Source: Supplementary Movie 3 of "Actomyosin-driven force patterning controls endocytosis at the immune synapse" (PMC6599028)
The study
The authors place primary mouse spleen B cells on soft polyacrylamide gels (about 500 Pa) coated with antigen (hen egg lysozyme, HEL) and use traction force microscopy, which calculates forces from the movement of fluorescent beads in the gel, to study mechanics at the B cell contact zone (immune synapse).

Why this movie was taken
To follow myosin II and the forces on the gel together in one live cell from a myosin II-GFP mouse. Three panels, apparently the same cell. Left: greyscale, probably transmitted light (not labelled). Middle: colour map, most likely of stress on the gel (blue low, yellow to red high), with arrows probably giving local direction and size, and the cell outline in white; no colour scale is shown. Right: cyan, most likely myosin II-GFP at the gel contact. The coating is presumably HEL; this is not stated for the movie. Printed clock runs from 0 to 195 s. Scale bar 2 µm.

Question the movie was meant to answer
How do the myosin II signal and the stress on the gel each change over time and space, and is there any relation between them?

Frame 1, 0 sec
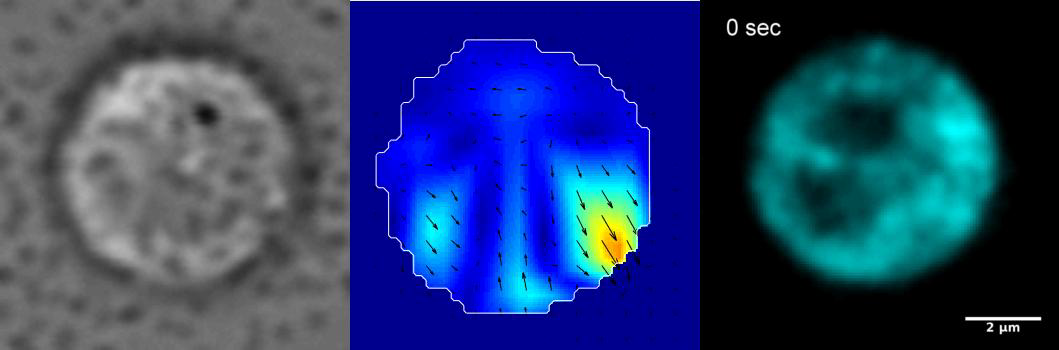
A B cell recognises antigen through its B cell receptor (BCR), and on a surface it cannot engulf it builds an immune synapse: receptor signalling drives actin remodelling, and myosin II filaments contract that actin. In other B cell work, forces passed through the BCR to antigen help the cell test binding strength and pull antigen off for uptake and presentation to T cells. Here the antigen, presumably HEL, is held on a gel soft enough to yield, so bead displacements report the cell's force while myosin II-GFP reports where the motor gathers.

The cell already has a rounded contact about 6-7 µm across, so attachment preceded this frame. Myosin II is enriched in a broad, uneven peripheral band, densest along one flank, and surrounds two poor zones, which could be organelles excluding it or thinly populated cortex. Stress is already present but patchy: the strongest focus lies at the edge on the myosin-rich flank, though offset from the brightest myosin. Arrows point inward at the opposite flank and part of the rim, yet outward at the strongest focus, so this is not simple centripetal pulling; pushing or force-reconstruction error at the edge could contribute. One time point cannot show whether motor and force are linked.

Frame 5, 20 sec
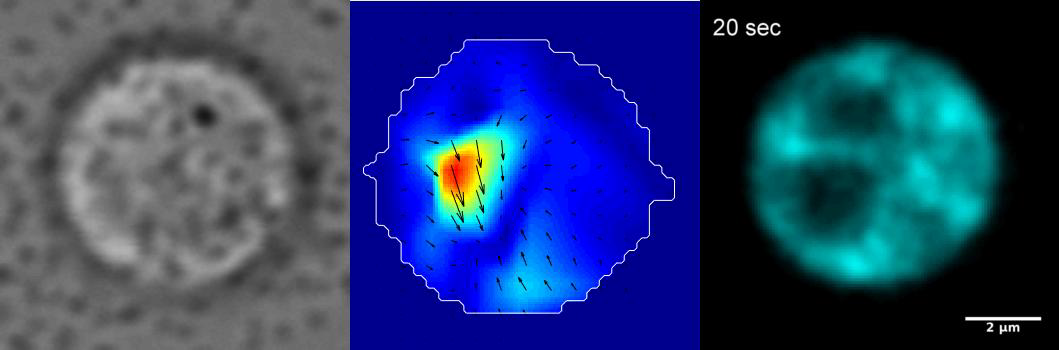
The B cell keeps a stable footprint while its traction turns over within seconds, suggesting brief, local pulls rather than one sustained contraction. The outward-directed stress at the rim on the myosin-rich flank collapses by 5 s, returns at the same spot by 10–15 s, then is gone at 20 s. Its recurrence hints at a real site, though edge error remains possible. Stress also appears inside the contact at 10 s, extends by 15 s, and by 20 s a stronger focus with a different pull direction occupies the interior on the opposite side.

Myosin II reorganises more gently: its broad band becomes patchier, a clump builds at the rim beside the larger poor zone, and a strand separates the two poor zones more clearly. The new focus lies near that strand and the larger poor zone, not on the densest myosin. Motor abundance at one spot therefore does not predict force there; motor activation, actin organisation, antigen-bound BCR linkage or tension carried through actin from elsewhere probably also matter. Force made without myosin is a weaker option, since a myosin II-knockout B cell in a companion recording of the study barely strains its gel.

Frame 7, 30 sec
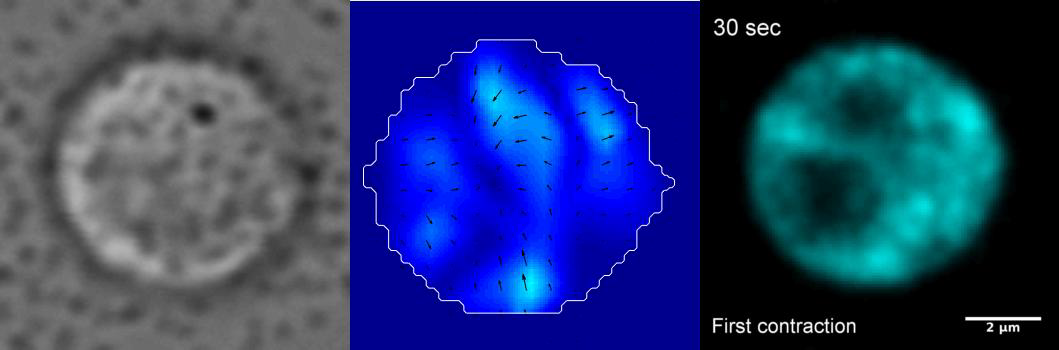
The B cell gives a brief two-sided pull, and the interior focus at 20 s proves to be its onset. By 25 s that focus has spread over much of one half of the contact with uniformly directed traction, while traction from the opposite rim strengthens against it. The two fields meet at a low-stress seam, as expected if a contractile actin network shortens between opposing anchorages on the gel. By 30 s most of this stress is gone, although the authors' "First contraction" label persists, so the labelled event may not be over. The remaining weak patches have mixed directions, some outward at the myosin-rich flank.

The footprint does not shrink, so force is released without detachment of the cell, probably through motor or actin turnover, or rupture of BCR–antigen bonds. Myosin II looks smoother at 25 s and clumpier at 30 s but keeps its overall level and its rim-rich layout, with both poor zones still empty and no recruitment to the stress peak. A pulse driven by activation of motors already in place would fit, but is not shown.

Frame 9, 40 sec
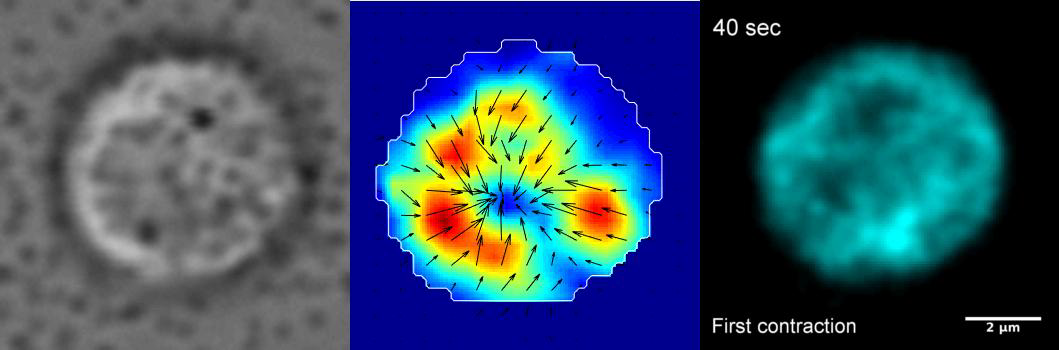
The B cell now contracts inward from nearly all sides while myosin II fills the middle of its contact. By 35 s, separate patches already pull inward, strongest at the rim near the dense myosin; by 40 s, average traction has risen more than threefold over 30 s and forms a partial ring of foci around a low-stress centre, where opposing pulls meet. Such coordination suggests a connected actin network shortening while anchored at several sites, probably through antigen-bound BCRs. The contact shrinks by only about 6%, so most of the footprint still holds.

Myosin II reorganises as force rises: its signal in the central contact climbs by about a third from 30 to 40 s while the rim stays nearly level, both poor zones fill, and a bright clump condenses inside the rim. Inward actin flow could contribute, but synaptic actin in other B cells flows at about 1–3 µm per minute on glass (PMC9142150), probably too slowly to fill these zones in 10 s. Local motor assembly, an organelle moving away, or cortex pressed into focus could add to it. The clump lies between stress foci, fitting a motor that transmits tension through actin to separate anchorages. The timing supports a link, but not causation.

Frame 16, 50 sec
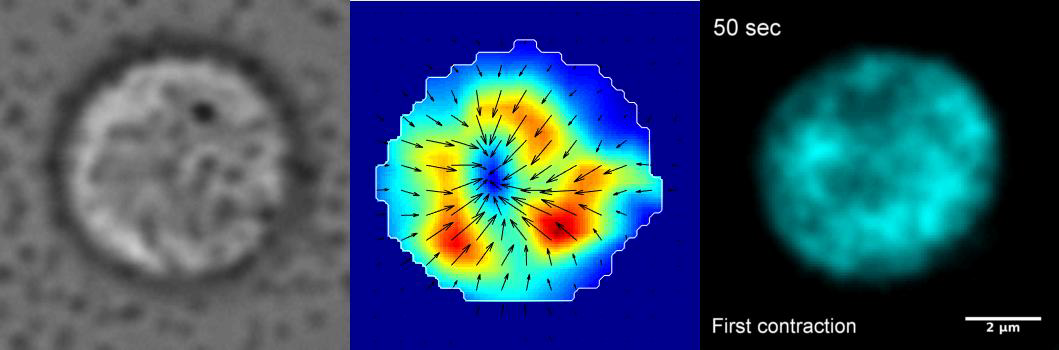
The B cell sustains its centripetal contraction for at least another 10 s, but passes the load between anchorages rather than pulling evenly. At 45 s, traction weakens over the half holding the strongest foci at 40 s and concentrates in an arc on the opposite side. By 50 s that arc has eased, two strong foci have returned in the weakened half, and average traction is the highest so far. Arrows still point inward throughout, while the convergence point moves about 1 µm. A connected actin network could shift tension this way as some BCR–antigen links yield and others engage, though neither is visible.

Myosin II follows the contraction as a whole but not focus by focus. The central contact keeps gaining motor, about two-thirds above its level at 30 s by 50 s, and now outshines the rim, which has not changed; the cell has swapped a rim-rich pattern for a centre-rich one as force peaks. Locally the match fails: the myosin clump extends along the rim at 45 s, yet the gel there bears little stress. By 50 s it has dispersed into several patches; one roughly overlaps a strong focus, while another focus lies over dimmer myosin. Motors gathered centrally may therefore generate tension that anchorages elsewhere bear, consistent with actin transmission.

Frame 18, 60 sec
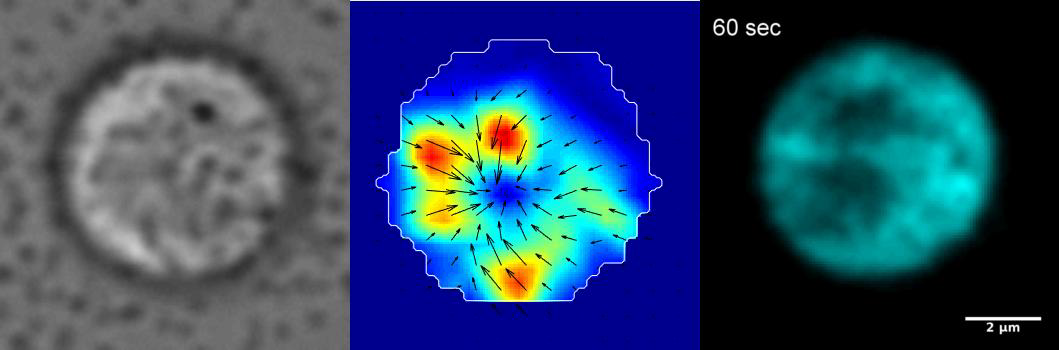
The B cell's first contraction breaks up rather than relaxing evenly. By 55 s, traction has fallen over much of the contact, holding longest in an arc on the myosin-rich flank. At 60 s the authors' "First contraction" label has gone, yet strong inward traction is back at a few separate foci, mostly on the opposite flank, while the previously loaded arc has weakened. The cell therefore stays mechanically engaged, probably with fewer anchorages carrying the load as others slip or actin turns over. The contact stays about a tenth smaller than before the contraction.

Myosin II leaves the middle over the same interval: central signal falls by almost a third from 50 to 60 s while the rim holds level, and the two poor zones reopen with a strand between them, much as before the contraction. Central enrichment thus rises and falls with the contraction. The total signal only returns to its starting level and the rim does not dim, so bleaching is an unlikely cause; a focus change could contribute. Locally motor and force still differ, since one strong focus lies near the smaller poor zone and the brightest myosin sits over only moderate stress. Residual motors pulling through actin could explain this.

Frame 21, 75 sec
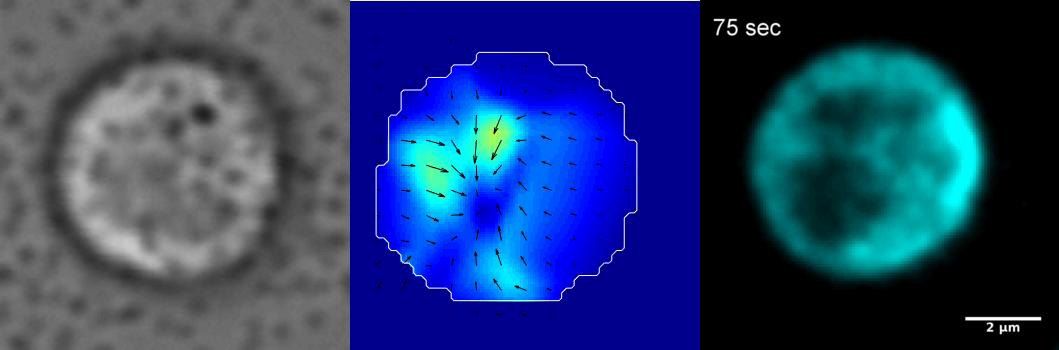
The B cell relaxes its grip on the gel as myosin II empties from the middle of the contact and gathers at one rim. Traction weakens by 65 s, when a few inward foci remain, and is low by 70 s, with no single convergence point. By 75 s modest inward pulling returns, mainly on the flank opposite the dense myosin and at a nearby interior focus.

Myosin II builds along the rim of its long-standing rich flank, forming a bright crescent by 70 s that persists at 75 s, while its central signal is back to the level before the contraction and the larger poor zone expands. Low force with a motor-poor centre keeps the pattern of the first contraction, but the gel under the crescent bears little stress, so dense rim myosin alone does not signal a pull. The contact keeps its area and slides roughly 0.2 µm away from the crescent, against a gel that does not drift. Motors there may therefore be tightening a cortex poorly anchored to antigen, like a retracting rear; they could instead be assembling before the next pull. Bleaching cannot explain the local gain, though a tilt of the cell could contribute.

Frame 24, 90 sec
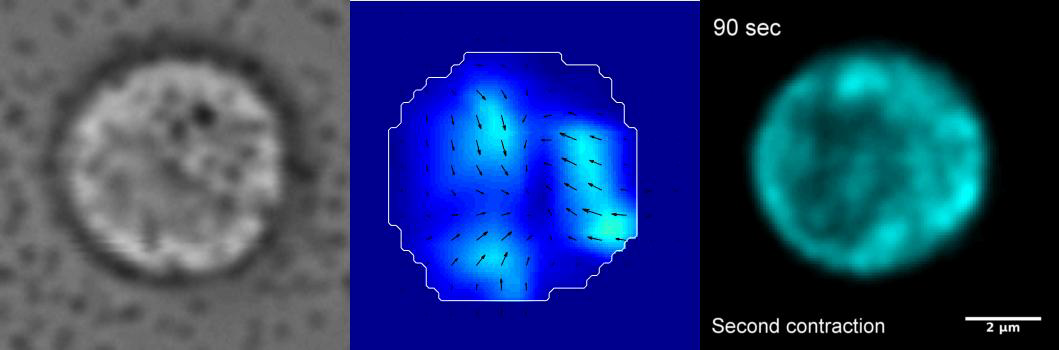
The B cell is reorganising into a second contraction, and the long-quiet myosin-rich flank begins to pull. At 80 s one moderate interior focus, at the edge of the larger poor zone, pulls toward the centre; by 85 s only a weak trace of it remains. The authors' "Second contraction" label appears then, although traction is weaker and only partly inward. By 90 s three weak to moderate patches converge from different sides, including one along the flank that held the crescent. As before the first contraction, an isolated pull precedes wider coordination.

Myosin II keeps its crescent through 80 s, then breaks it into rim patches while signal spreads into both poor zones, as in the first contraction. By 90 s the emptiest parts of the contact have largely filled although average traction is still low, so here the inward spread of motor slightly precedes the main force. Traction at the rich flank also rises after the crescent disperses, modestly favouring my idea that motors assemble before a pull. Redistribution onto better-anchored actin, or new BCR–antigen links, could equally explain the delay. Neither is visible, and a focus change could contribute to the interior signal.

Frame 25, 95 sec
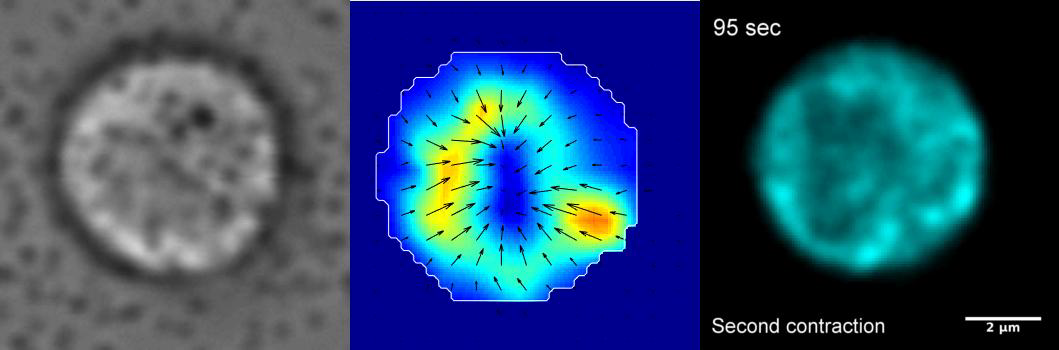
The B cell now enters the full phase of its second contraction: within 5 s, three modest patches become a nearly continuous ring of inward traction around an elongated low-stress centre, and average traction doubles. As in the first contraction, weak scattered pulls lead abruptly into coordinated force, so the cell probably shortens one connected actin network again, anchored around much of the contact.

Myosin II again fills the middle as force rises: its central signal has climbed by about 30% since 85 s while the rim stays level, and the poor zones are no longer empty. Recruitment to the central contact therefore accompanies the surge, although motor activation or better actin–antigen coupling may add to it. Local matching is looser. The strongest focus sits near the rim of the myosin-rich flank, close to bright patches, which fits motors gathering before they load the gel, since this flank held the crescent about 20 s earlier. Yet a long arc on the opposite side pulls hard over only moderate myosin, and the brightest rim patch elsewhere overlies modest stress. Because opposing tractions must nearly balance, that arc may partly bear tension generated elsewhere.

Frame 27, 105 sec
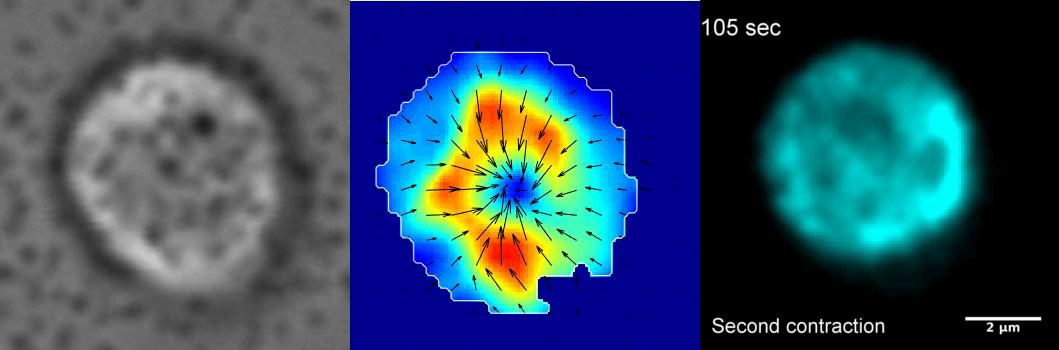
The B cell drives its second contraction to the strongest traction so far and visibly shrinks its contact. By 100 s, strong traction nearly encircles the contact and all arrows meet at one small low-stress point, consistent with a well-connected actin network shortening against many anchorages. By 105 s traction has eased along the myosin-rich flank, leaving high foci on the other sides, still aimed at that centre; load has shifted more than it has been lost.

Myosin II keeps filling the central contact, which is as bright as the rim by 100 s and brighter by 105 s, with the poor zones occupied. A dense crescent wraps a small poor zone at the rim at 105 s, where the gel is less loaded than 5 s before; motors may accumulate there where actin has slipped and compacted, or while transmitting tension elsewhere. The myosin footprint contracts by about 10% in 10 s, to roughly a fifth below its area before the first contraction, so some of the rise in density is compaction. Beyond its lower edge the cell bulges with only faint myosin, perhaps a pressure-driven protrusion lifted from the gel; the notched outline makes edge stress there less reliable.

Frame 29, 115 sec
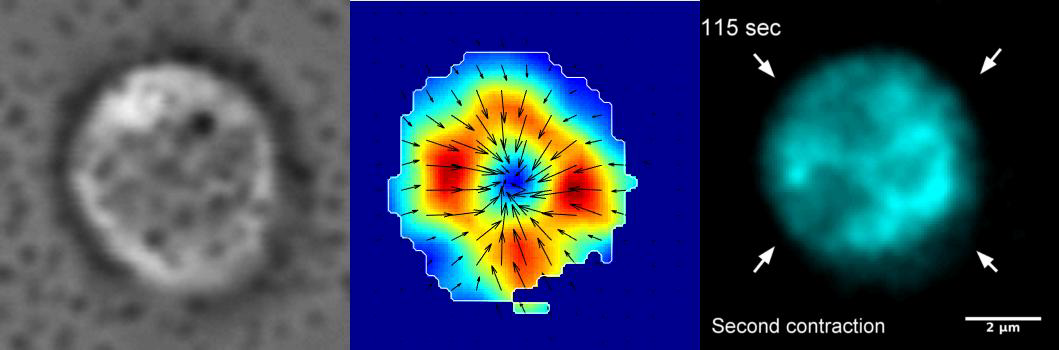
The B cell brings its second contraction to its strongest traction so far. By 110 s the myosin-rich flank pulls hard again and nearly closes the ring; by 115 s the strongest traction sits in two opposing foci, on that flank and directly across, aimed at one low-stress centre while the other sides ease slightly. A connected actin network now probably carries most tension along one axis. The myosin footprint is about a quarter smaller than before the first contraction.

Myosin II moves inward: the rim crescent breaks up and shifts off the edge, leaving a dimmer fringe, while a clump forms on the opposite side. Central signal is now almost 80% above its level at 85 s and about half again as bright as the rim, the most centre-rich state so far, at the same time as the highest force. The two myosin-rich areas roughly overlie the two strongest foci, the best spatial match so far; still, another strong arc lies over dim myosin. The flank was already loaded at 100 s, before its crescent formed, so the crescent's return to load does not prove that assembly drives pulling. The authors' four inward arrows presumably mark this contraction. Contractile actin flow and shrinkage of the contact could both carry motors inward, though a softer focus may exaggerate the spread.

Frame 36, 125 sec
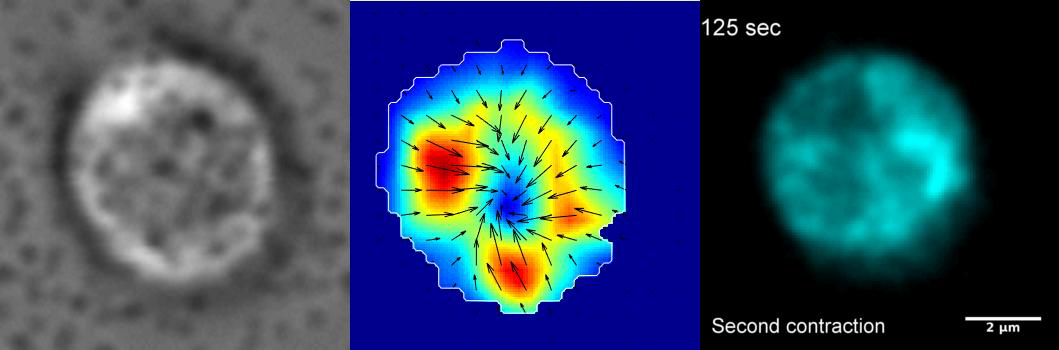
The B cell's second contraction passes its peak and becomes lopsided, although the cell still pulls inward. At 120 s traction drops and the ring splits into separate foci, with a low-stress gap reaching from the centre toward one side. By 125 s two foci have strengthened again, one opposite the myosin-rich flank and one near the lower edge, while that flank keeps only a broad, moderate arc and a small focus. Because tractions must nearly balance, the arc probably shares the opposing load. Some anchorages may have slipped while others kept or regained tension, as at 45–60 s.

Myosin II starts to leave the middle as force declines: central signal falls about 15% from 115 to 125 s, with the rim nearly steady. Individual foci behave differently. The clump near the opposite focus disperses, yet force there recovers, while the rich flank condenses into a bright rim hook as its traction falls, so the local match at 115 s was transient. Motors may be collecting in compacted, poorly anchored cortex, as suggested at 75 s, or preparing another pull. The local gain argues against simple bleaching, though a focus change could contribute to dimming elsewhere.

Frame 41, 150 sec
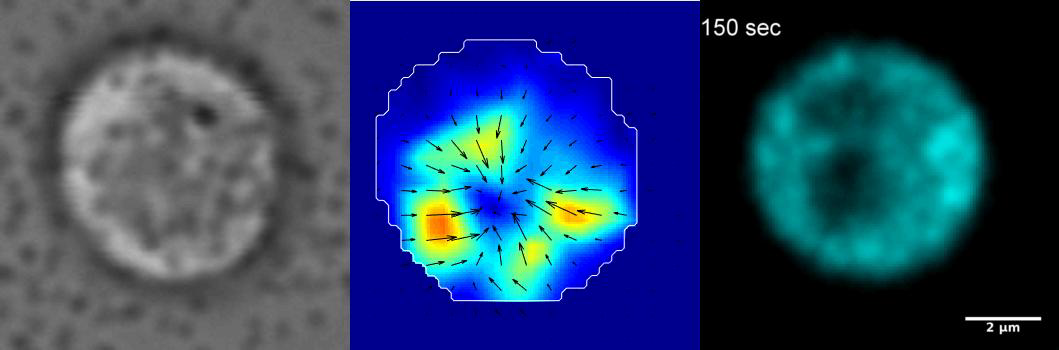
The B cell holds its second contraction on a plateau, then unwinds it and spreads its contact again. The ring of inward traction re-forms at 130–135 s, although the authors' "Second contraction" label is gone by 130 s, but average traction stays below the peak at 115 s. From 140 s the ring breaks into separate foci, and by 150 s a few weaker ones remain, still pulling toward one centre. The network therefore probably stays under tension through fewer anchorages.

Myosin II at the rich flank's rim thickens by 130 s as a strong focus returns beside it, so gathering and pulling coincide there. By 135 s the motors form a bright arc around the lower half, and the contact reaches its smallest area, almost 30% below that before the first contraction. Motor then leaves the middle: by 150 s central signal is about a third lower than at 130 s while the rim is unchanged, and the inner poor zone reopens near the convergence point. The myosin footprint widens by about 0.7 µm from 135 to 150 s and fills the former faint bulge, as if cortex released from contraction re-spreads. Total signal rises as density falls, so bleaching cannot explain the dimming; a focus change could contribute.

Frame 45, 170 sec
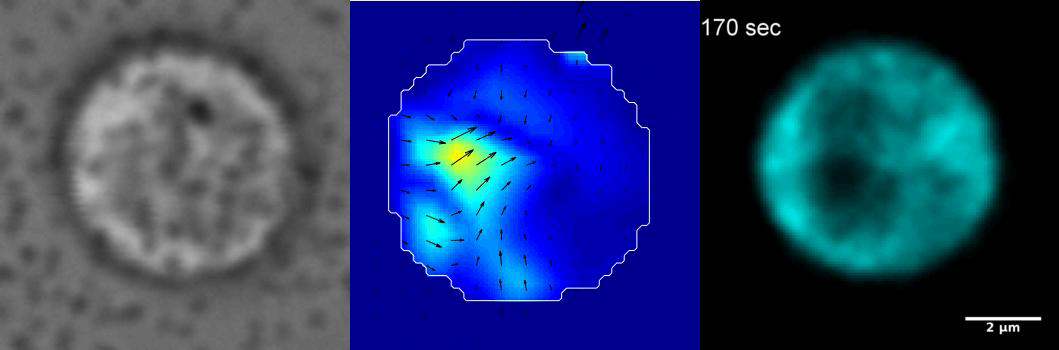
The B cell ends its balanced centripetal pull by losing one side's grip. Opposing tractions still meet at 155–160 s, although that convergence point shifts. By 165 s traction on the flank with the brightest myosin II has collapsed, leaving one strong interior focus on the other side pulling across the cell, and by 170 s this too has eased. The footprint holds, so anchorages probably slipped or actin turned over without detachment. Traction this one-sided should not balance, so opposing force may be too diffuse to resolve or lost in reconstruction; the small outward edge patch is probably an artefact.

Myosin II gathers in a bright rim patch at 155–160 s just before that flank unloads, so assembly does not reliably predict a pull. The patch then spreads inward and dims, while the opposite rim brightens, arguing against bleaching alone. The lone focus lies near the strand between the reopened poor zones. Similar isolated pulls preceded both contractions, so it could be a remnant or a precursor.

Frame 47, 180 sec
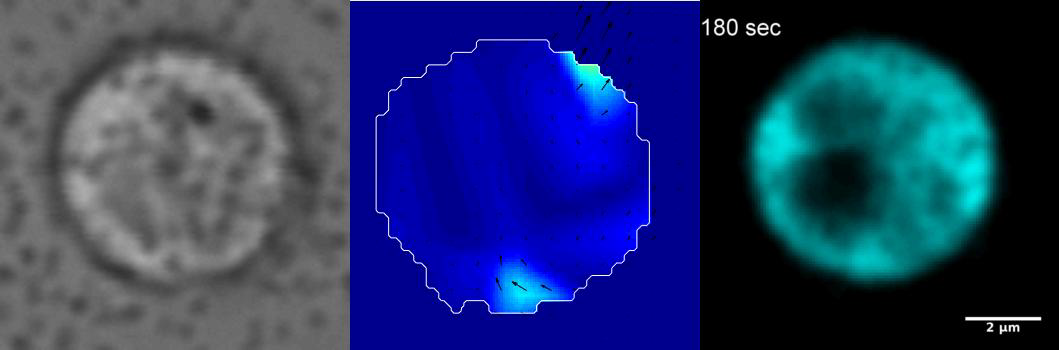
The B cell makes one more opposed pull, then lets the gel relax almost completely, to its lowest traction so far in the movie. At 175 s the lone focus has moved toward the rim and a weaker field pulls against it across a low-stress seam, so a short stretch of actin probably still spans two anchorages. By 180 s both are gone. Loss of tension or of BCR–antigen links could explain this; the footprint holds and even widens slightly on that side. The disappearance does not settle whether the pull was a remnant, since the one at 80 s also vanished before a contraction.

Myosin II stays abundant, with a total signal above that at 0 s, but it is now confined to the rim: the rich flank brightens while the larger poor zone is darker than at any earlier time. A full supply of motor with a motor-poor centre thus coincides with almost no force, so placement, activation or anchorage matters more than total amount. Only a small inward focus at the lower rim matches a myosin clump. The outward edge patch has grown, with arrows extending beyond the cell; gel movement outside the outline or reconstruction error remains likelier than pushing, and similar edge patches appear in the study's antigen-free (BSA) control.

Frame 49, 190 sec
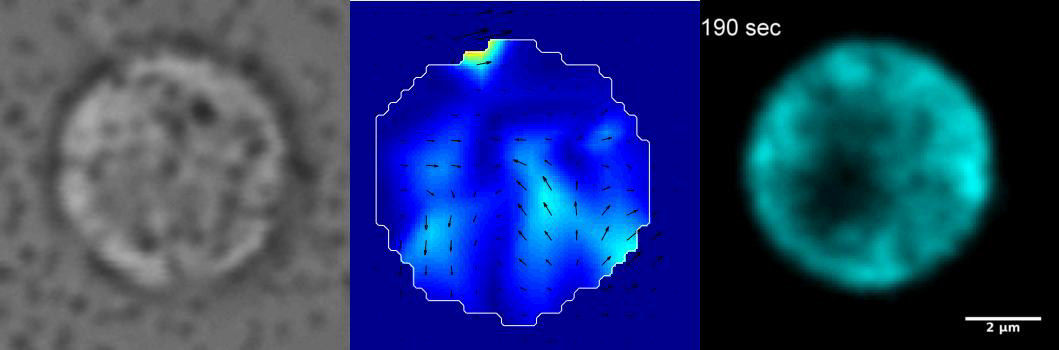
The B cell re-engages the gel after its quiet spell, but weakly and without the shared convergence of its two contractions. At 185 s a faint traction band runs from the lower rim to the flank with the brightest myosin II, its arrows aimed mostly across and outward; a pull this one-sided cannot balance, so part may be drift or reconstruction error. By 190 s two interior fields partly oppose each other across a low-stress seam, while patches nearer the lower rim point outward. A short actin span may have tightened between two anchorages, as before the first contraction, but stress this weak and disordered also resembles that of a B cell on antigen-free (BSA) gel in a companion recording, and no contraction is labelled here.

Myosin II loses its clump opposite the brightest flank and gathers in rim patches. The larger poor zone becomes less sharply bounded but does not fill: central signal falls further, whereas it rose at the onset of both contractions. The motor pattern therefore gives no sign that a coordinated pull is starting. The strongest interior traction lies inside the bright rim, not on it. The outward edge patch vanished at 185 s and a new one appeared elsewhere on the rim, strengthening the artefact reading.

